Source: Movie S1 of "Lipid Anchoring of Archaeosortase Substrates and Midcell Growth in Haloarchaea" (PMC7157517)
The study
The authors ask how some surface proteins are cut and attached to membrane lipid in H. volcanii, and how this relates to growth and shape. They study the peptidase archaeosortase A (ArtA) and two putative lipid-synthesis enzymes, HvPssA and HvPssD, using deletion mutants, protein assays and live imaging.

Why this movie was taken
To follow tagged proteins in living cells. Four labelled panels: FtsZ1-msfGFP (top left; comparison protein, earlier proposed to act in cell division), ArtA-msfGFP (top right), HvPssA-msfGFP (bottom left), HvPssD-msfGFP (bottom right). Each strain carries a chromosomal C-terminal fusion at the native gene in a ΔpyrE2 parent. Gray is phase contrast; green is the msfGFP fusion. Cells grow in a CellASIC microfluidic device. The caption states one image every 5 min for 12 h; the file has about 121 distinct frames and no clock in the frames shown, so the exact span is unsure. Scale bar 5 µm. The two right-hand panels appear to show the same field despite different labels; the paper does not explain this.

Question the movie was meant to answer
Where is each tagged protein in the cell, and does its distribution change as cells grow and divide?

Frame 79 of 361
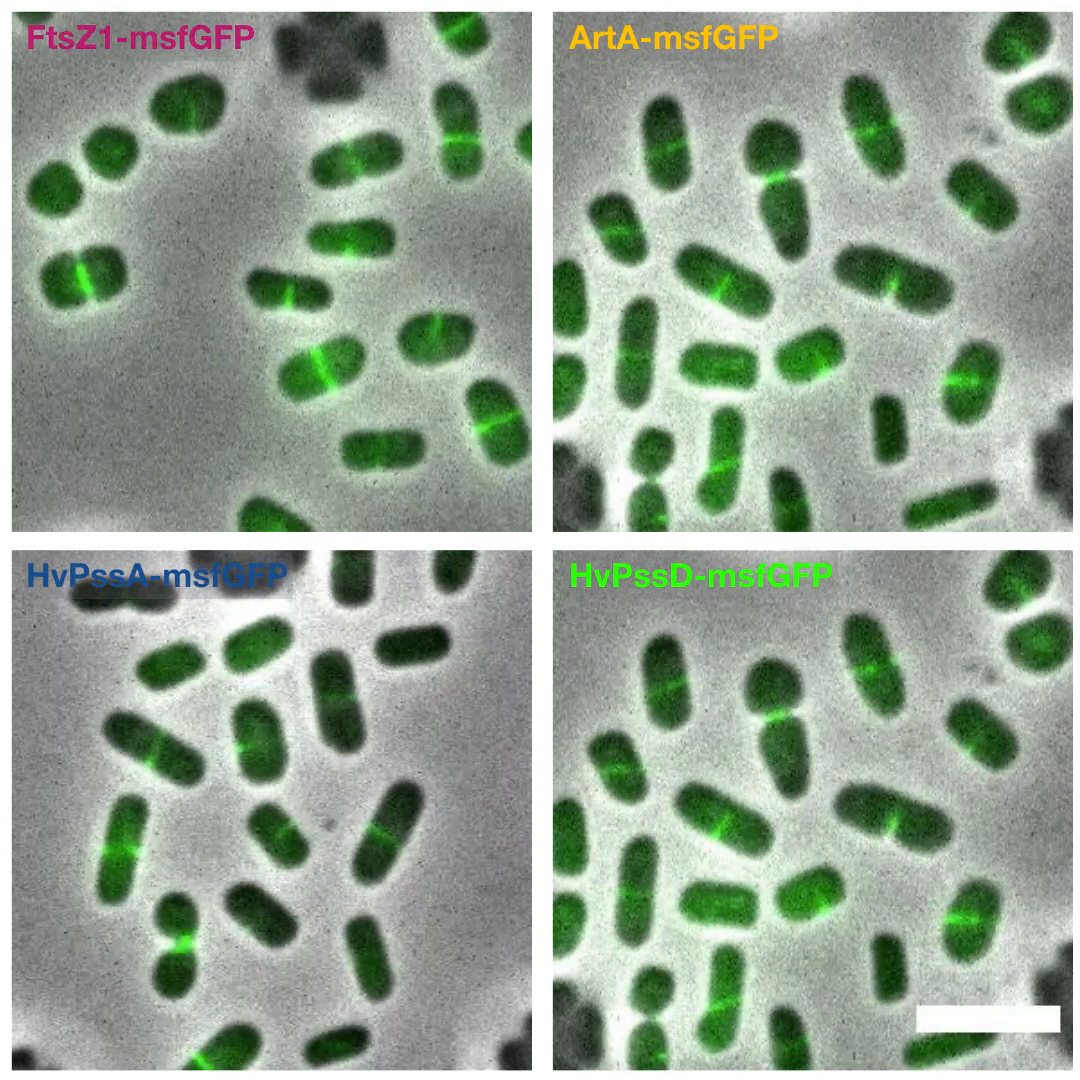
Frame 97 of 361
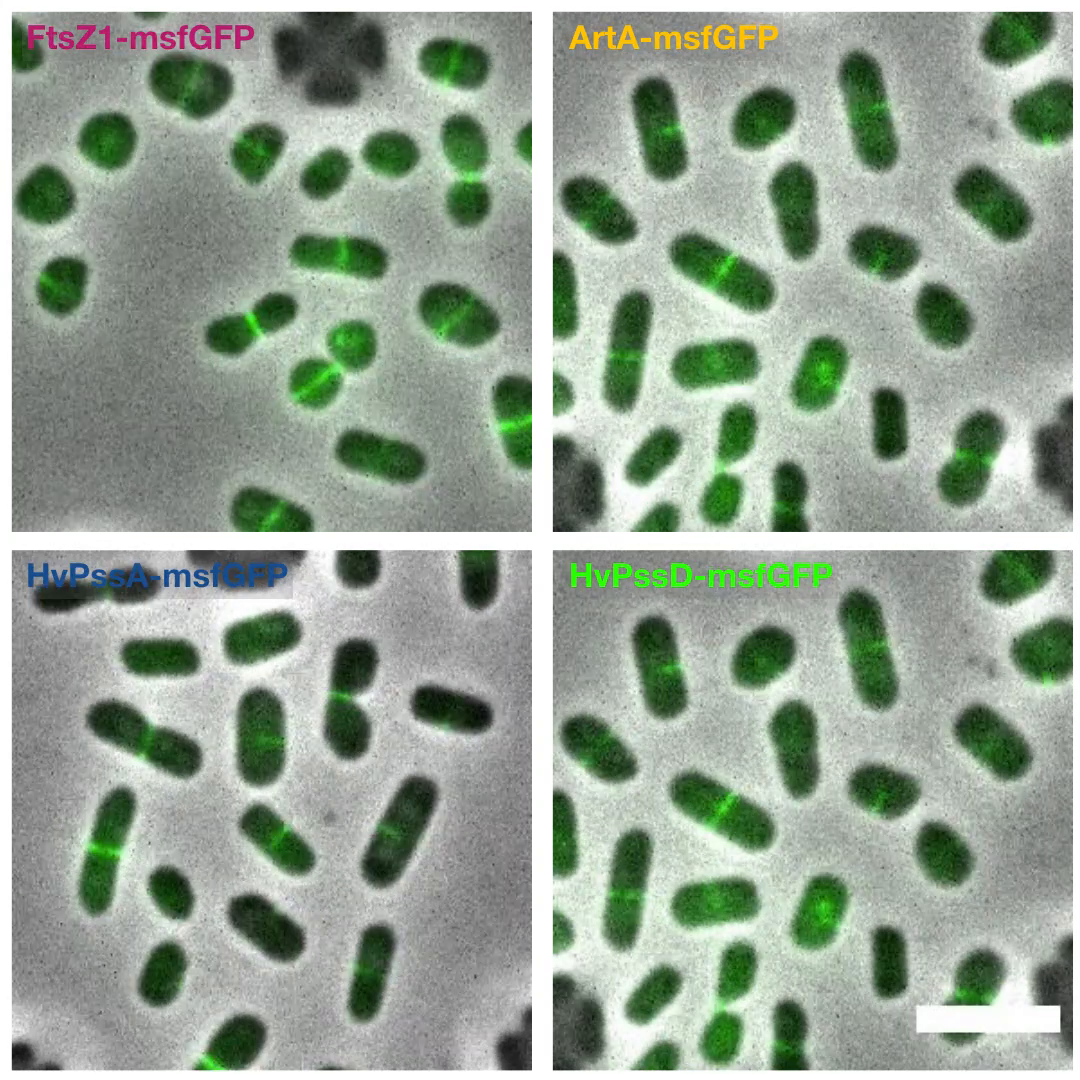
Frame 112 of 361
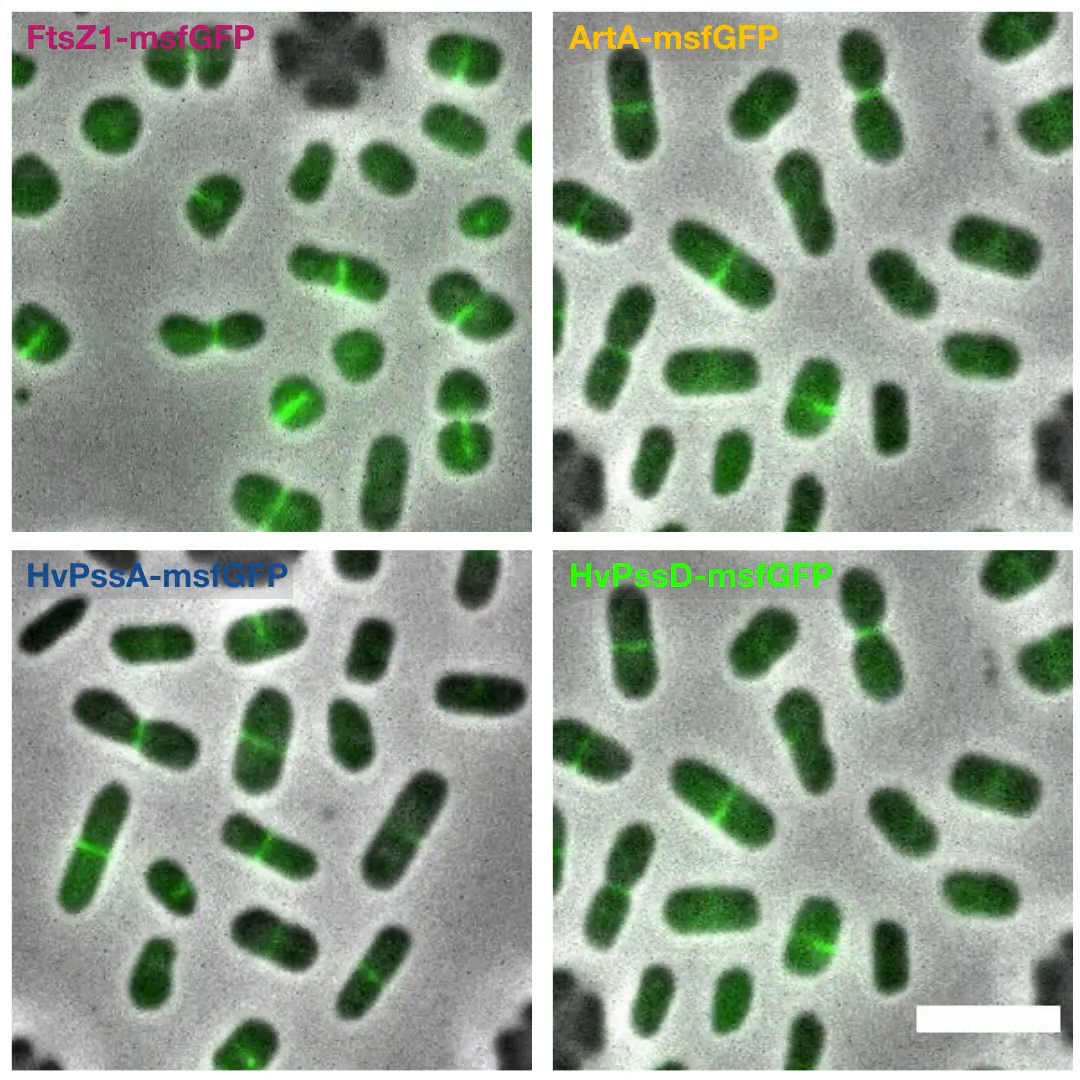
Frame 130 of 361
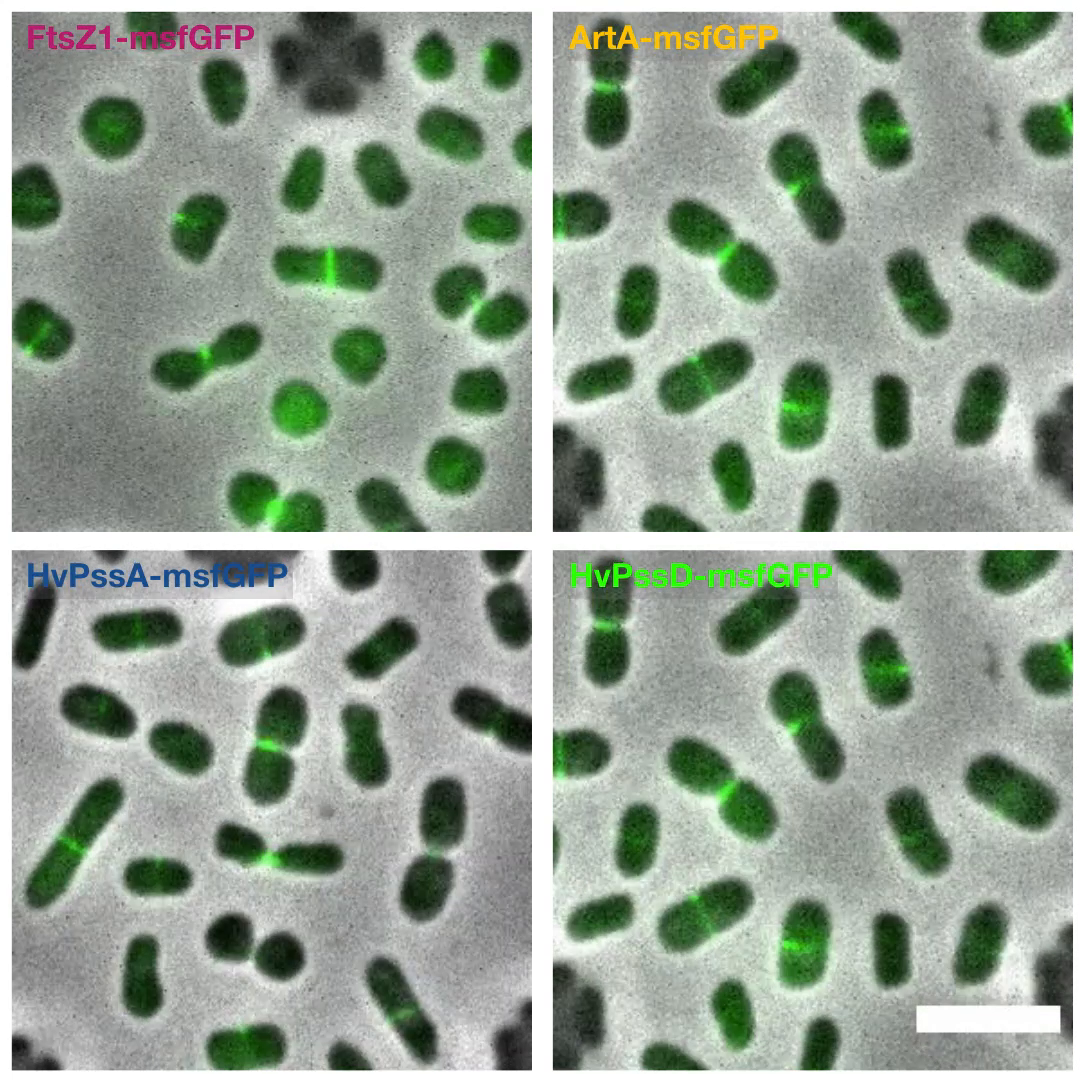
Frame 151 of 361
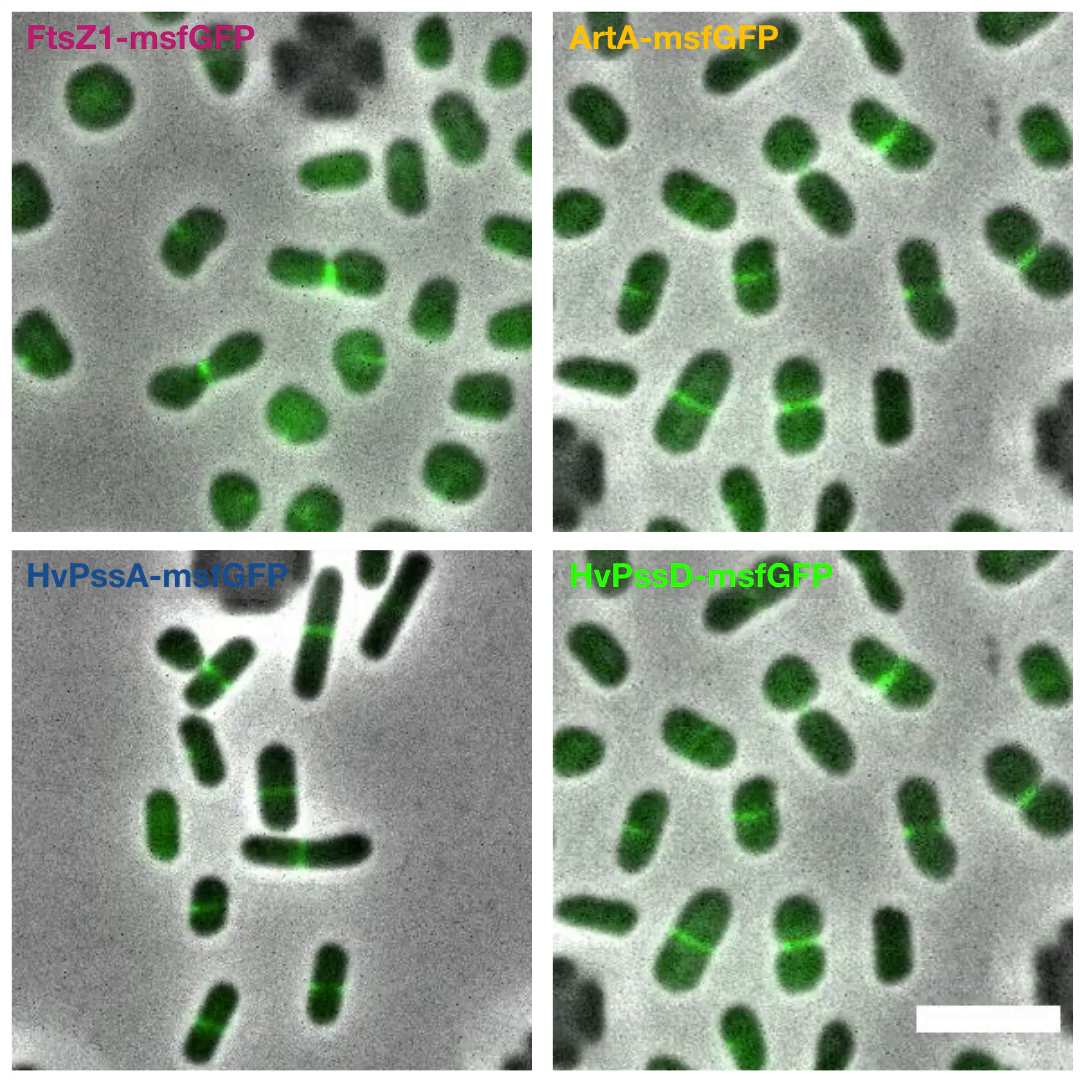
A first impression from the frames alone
Constriction stops half-way with FtsZ1 still at the neck, then resumes and finishes at normal speed. Seen: the pair narrows to a neck of about 0.7 µm and holds it for many acquisitions (about 95 min at the stated interval) while neighbours divide. Neck FtsZ1 dims and recovers, brightens again, and the neck then closes in about three acquisitions. Inference: FtsZ1 at the neck is not enough to keep the membrane moving inward. A separate constriction drive, perhaps FtsZ2 or envelope supply, seems to have been lost and regained. A reversible mid-constriction checkpoint is a more speculative reading. Only one cell shows this.

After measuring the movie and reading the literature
Archaeal cell pauses half-pinched, then finishes dividing
One salt-loving archaeon, out of 43 divisions followed in this movie, pinched to a neck about 0.8 µm wide, held it for about 95 minutes while it kept growing with the labelled division protein still at the neck, and then finished in about 20 minutes; the cause is unknown.

What caused the pause cannot be tested with this movie: FtsZ2, SepF and DNA are not imaged, and there is one case.

What is seen is firm. In the panel labelled FtsZ1-msfGFP, one rod-shaped H. volcanii cell narrowed from about 1.15 to 0.82 µm in three acquisitions, then held 0.81 ± 0.03 µm for 20 (95 min at the stated interval) with no trend, then separated within five. The later showing is a replay. Of 43 fully observed divisions in S1, this is the only such pause: 24 acquisitions strongly constricted, against 1-9 for the rest. It survives threshold changes and rotation.

The cell gained about 40% in area meanwhile, at a lower relative rate than before but much like its sister. FtsZ1 signal stayed at the neck. It was brightest when movement stopped, then seemed to halve and recover near the restart. That trace is noisy and has one comparison ring. In this cell FtsZ1 at the neck was not enough, as the first reader said. A drive lost and regained remains untested.

The sister adds a clue. Born together and equal in size when the pause began, the two parted within one acquisition of each other. The paused cell began constricting at 3.8 µm², second smallest of 43, and split at an ordinary 5.33 µm². Premature furrowing that waits for a later condition fits this, but evidence against it is substantial. Another small cell divided at 3.72 µm² without waiting, and onset size does not predict duration. The paused cell's cycle was joint longest among fully tracked cells; five other sister pairs differed by 1 to 15 acquisitions, so the match could be chance.

A duller rival is a partly impaired FtsZ1 fusion. The pause occurs in 1 of 10 FtsZ1-panel divisions, 0 of 33 elsewhere and 0 of about 102 before induction in S2, and Fig S3D does not test the FtsZ1 fusion. One event cannot decide. In S2 three viewed cells hold or slow at a neck around or after SLG-msfGFP induction and one finishes, but that condition is perturbed.

The paper reports only persistence at midcell during cytokinesis. Rings that fail to constrict are known from SepF depletion; what is left as new is one spontaneous pause with recovery. Liao et al. 2021 could not be opened. Dual-colour FtsZ1/FtsZ2 imaging with a DNA dye, in many sister pairs and beside untagged FtsZ1, would decide.

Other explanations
1. Constriction drive lost then regained, such as FtsZ2/SepF (the reader's idea), about 0.25. For: SepF depletion blocks constriction of formed FtsZ1/FtsZ2 rings (PMC8187382). Untested here.
2. Impaired FtsZ1-msfGFP, the tagged native gene, about 0.2. For: stall in 1 of 10 FtsZ1-panel divisions, 0 of 33 in the other panels and 0 of about 102 before induction in S2; Fig S3D shows normal shape for the ArtA, HvPssA and HvPssD fusions but does not include FtsZ1. Against: nine others in the panel spend only 1-6 acquisitions. One event cannot show enrichment.
3. Envelope supply shortage at the neck, about 0.1. For: held necks in S2 with SLG-msfGFP. Against: 40% growth during the stall; in S2 induction, medium change and crowding coincide.
4. DNA in the neck, about 0.1; no DNA label.
5. Local FtsZ1 shortage: cannot start the stall, which began at maximal GFP, but may prolong it.
6. Projection or segmentation artefact, about 0.05. Against: three thresholds, in-plane swinging with unchanged width. Narrowing only in z is not excluded.
7. Light damage or chamber contact. Against: neighbours divide normally; no contact is seen during the stall. Not tested directly.

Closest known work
Nearest opened: PMC8187382 (passages). SepF depletion in H. volcanii blocks constriction of formed FtsZ1 and FtsZ2 rings, with no septum closure; it cites Liao et al. for FtsZ1 as recruitment hub and FtsZ2 in constriction. Same: a ring with FtsZ1 is not sufficient, so that principle is not new. Left as new: one undepleted (though tagged) cell that stopped part-way, kept growing, and finished. Its time-lapses were every 15-30 min.
PMC7612411 (Liao et al. 2021; tried, not in the open collection): the likeliest place for a prior record; unchecked.
PMC5760450 (Caulobacter FzlA and constriction rate; abstract only): bacterial precedent for regulated rate, not a reversible stop.
PMC7157517 (source, opened): no pause reported.

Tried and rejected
Replay at 274-345 as a repeat: same images. Bleaching or global focus for the GFP dip: sister's ring stayed steady, one ring only. Generally slow constriction in this panel: the other nine spend 1-6 acquisitions. S2's 33-frame and 13-frame pre-induction necks as repeats: a chain and a one-sided furrow. S2's 50-frame case: one-sided furrow. Strict size gate: a 3.73 µm² cell finished without a pause; no correlation in 42 divisions. Tracks with unchanging 0.1-0.2 µm necks beside printed labels: segmentation errors. Other long S2 tracks after induction were not viewed one by one and are not counted.

